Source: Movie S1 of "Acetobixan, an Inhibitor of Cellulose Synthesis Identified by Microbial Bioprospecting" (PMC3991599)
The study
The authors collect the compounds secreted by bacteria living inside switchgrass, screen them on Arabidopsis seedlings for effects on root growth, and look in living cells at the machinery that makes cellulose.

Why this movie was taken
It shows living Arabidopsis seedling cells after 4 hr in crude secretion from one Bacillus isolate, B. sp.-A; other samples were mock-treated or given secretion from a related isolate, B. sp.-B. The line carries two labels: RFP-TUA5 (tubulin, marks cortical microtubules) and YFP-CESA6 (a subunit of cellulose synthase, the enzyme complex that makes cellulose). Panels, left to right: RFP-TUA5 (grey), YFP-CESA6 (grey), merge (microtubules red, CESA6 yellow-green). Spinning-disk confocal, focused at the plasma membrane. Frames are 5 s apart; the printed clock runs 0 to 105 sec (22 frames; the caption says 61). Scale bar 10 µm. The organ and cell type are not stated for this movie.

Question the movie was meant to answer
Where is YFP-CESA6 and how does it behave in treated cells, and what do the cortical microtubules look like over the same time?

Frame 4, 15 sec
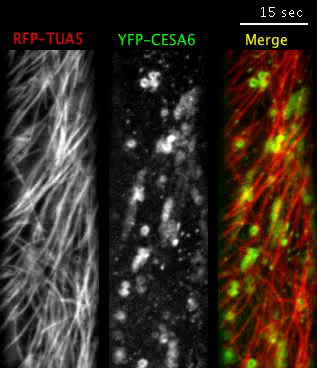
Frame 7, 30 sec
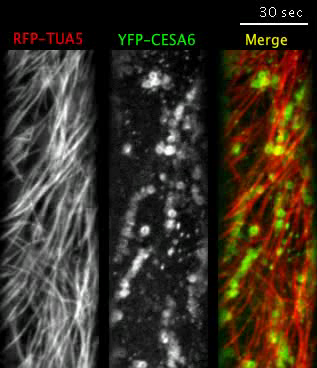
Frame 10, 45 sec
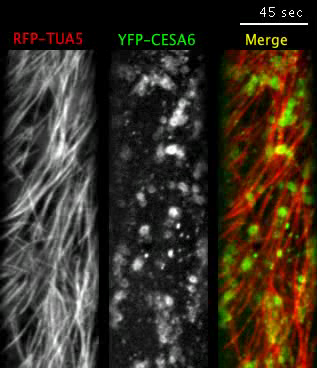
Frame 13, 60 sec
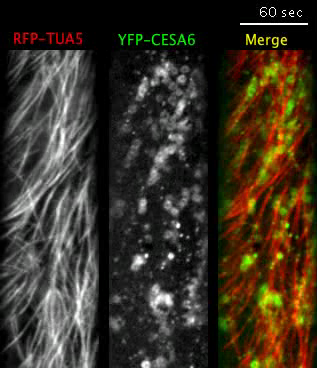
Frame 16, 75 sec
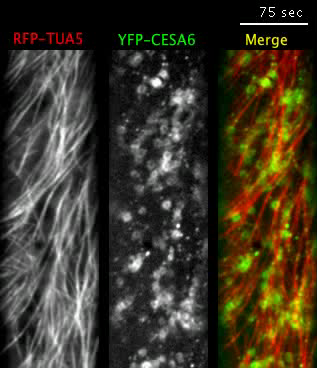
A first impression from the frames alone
A small CESA6 punctum appears exactly where a Golgi body had paused: possible delivery event or left-behind compartment. Seen: a Golgi-like body sits at one address beside the brightest cluster from about 15 to 30 sec. At 35 sec the large body is gone and a much smaller, sharp CESA6 punctum occupies the same spot within the precision of the close-up. It stays there through about 50 sec, and a bright spot is still at or next to that address to about 65 sec, although another Golgi body then lies against it. Known: in other Arabidopsis work, paused Golgi and small CESA compartments are linked with insertion of synthase at the cortex. Inference: the Golgi may have left a compartment or a new complex behind, so delivery need not be fully blocked in this cell. Alternatives are a punctum already present under the Golgi glare, as seems true of the one at the oblique file's tip, or a Golgi body sinking until only its top is in focus. A single case cannot decide.

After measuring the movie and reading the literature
Small cellulose-enzyme spot seen after Golgi fades
In one bacterially treated plant cell, a tiny long-lived spot of cellulose-making enzyme sits on a microtubule bundle exactly where a bright Golgi-like body faded from view, but this one event cannot show whether the body left it there or had merely been hiding it.

The test that matters cannot be made: nobody can see, in this file, whether the spot was there before the Golgi. A bright Golgi-like body covers the address from the first frame and is saturated until 25 s. What follows concerns one event in one cell.

The event itself is real. Between 25 and 45 s the body fades in place, smoothed intensity falling from 148 to 50, rather than visibly travelling away. A compact punctum (sigma about 0.19 µm) remains within about a pixel of one position from 35 to 50 s, and is followed to the end at 105 s, longer than first reported. It dims to 45 s and brightens again. It then creeps along a bright microtubule bundle at roughly 0.5 µm per minute, while the microtubule image shifts half a pixel or less. That is faster than three quarters of the 54 long-lived puncta but within their range.

Was it hidden or left behind? The evidence divides. For hiding, the same cell has one clear example: a spot at (145,256) is distinct at first, merges with a bright body at 15-25 s and is distinct again, in place, by 35-45 s. Across 119 places that were clear, then covered, then clear again, puncta were gained 16 times and lost 16 times, and 13 and 11 times of 135 at a second threshold, so covering bodies show no net deposition. Scored departures left a punctum in 2 of 5 and 1 of 9 cases, not significantly above chance. Against hiding, only 5 of 21 (or 7 of 20) spots seen after covering had been visible before. S2 gave one marginal positive among its two tests, in a crowded membrane.

For leaving behind, a faint ridge joins the punctum to a body 2 µm above at 35-40 s and weakens by 45 s. It resembles published Golgi tails that break on microtubules (PMC10656550; 42 of 71 events). But the upper body is already separate at 30 s, so no pulling is seen. Microtubule position is weak support: the bundle is broad, and 9 of 54 long-lived puncta lie on comparably bright signal. Direct insertion, known as pause then movement (PMC8745698), lacks a visible arrival.

The source paper already reports small microtubule-associated CESA compartments under this treatment and cites this movie; the passages read do not describe this event. I favour a pre-existing compartment only slightly (0.47 against 0.35). The kind of object is known, and whether delivery persists in treated cells is untested here.

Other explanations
(a) Left behind by the Golgi as a tail-derived SmaCC/MASC, about 0.35. For: exact position, on a microtubule bundle, and a transient ridge in f8-f9 weaker by f10, like the tails of PMC10656550; most post-cover puncta had no visible predecessor (16/21, 13/20). Against: the upper body already coexists with the lower in f7, so no Golgi is seen pulling away; the ridge may be out-of-focus remnant; no significant excess of residual puncta in this movie (2/5, 1/9); gains and losses balance.
(b) New synthase delivery at the membrane, about 0.1. For: little motion at first, then movement at 0.46-0.6 µm/min. Against: onset hidden, f13-f15 fits contaminated, one object, compartments also move on microtubules.
(c) In-focus cap of the sinking Golgi, about 0.07. For: it appears as the body fades and is dimmest in f10. Against: compact and traceable for about 70 s, brightens after f10.
(d) Noise, compression, drift or bleed-through, about 0.01. Against: present through f8-f22, drift negligible, and the ridge fades while the microtubule stays bright.

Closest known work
Nearest: PMC10656550 (opened). Golgi membrane anchors to a cortical microtubule, a tail stretches and breaks, leaving a SmaCC/MASC (42/71 tail events). Same: small CesA compartment on a microtubule where a Golgi was. Different: there the tail and its rupture are seen, with STELLO and CesA labels, mainly in basal hypocotyl; isoxaben-induced compartments lacked STELLO and were judged a different population. Left as new: only a possible instance in a cell treated with this bacterial secretion, unproven.
PMC8745698 (opened): CSC vesicles pause 60-90 s, then move linearly; 53 of 62 delivered at microtubules. Different: arrival is seen, 3 s interval.
Crowell 2009 and Gutierrez 2009 are known here only as cited inside PMC8745698; not opened. PMC5768717 (moss) abstract only.

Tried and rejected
Resolving the punctum before departure: fits in f1-f7 broaden or fail on the saturated body. Departures against random uncovered positions: no significant excess in the main movie; one of four tests reaches P=0.03; few events, little power. Puncta before and after covering: before-no/after-no 82, gained 16, lost 16, kept 5 (threshold 110); 104, 13, 11, 7 (threshold 100); episodes are crude pixel-based calls and not all are Golgi pauses. My earlier arguments from (178,226) and from the second body's visit were dropped because neither spot was hidden. Constant brightness was dropped. Bleed-through as source of the ridge rejected. A poorly seeded manual track near (168,268) failed, though the automatic tracker found that spot. Only 22 of the stated 61 frames are in the file.

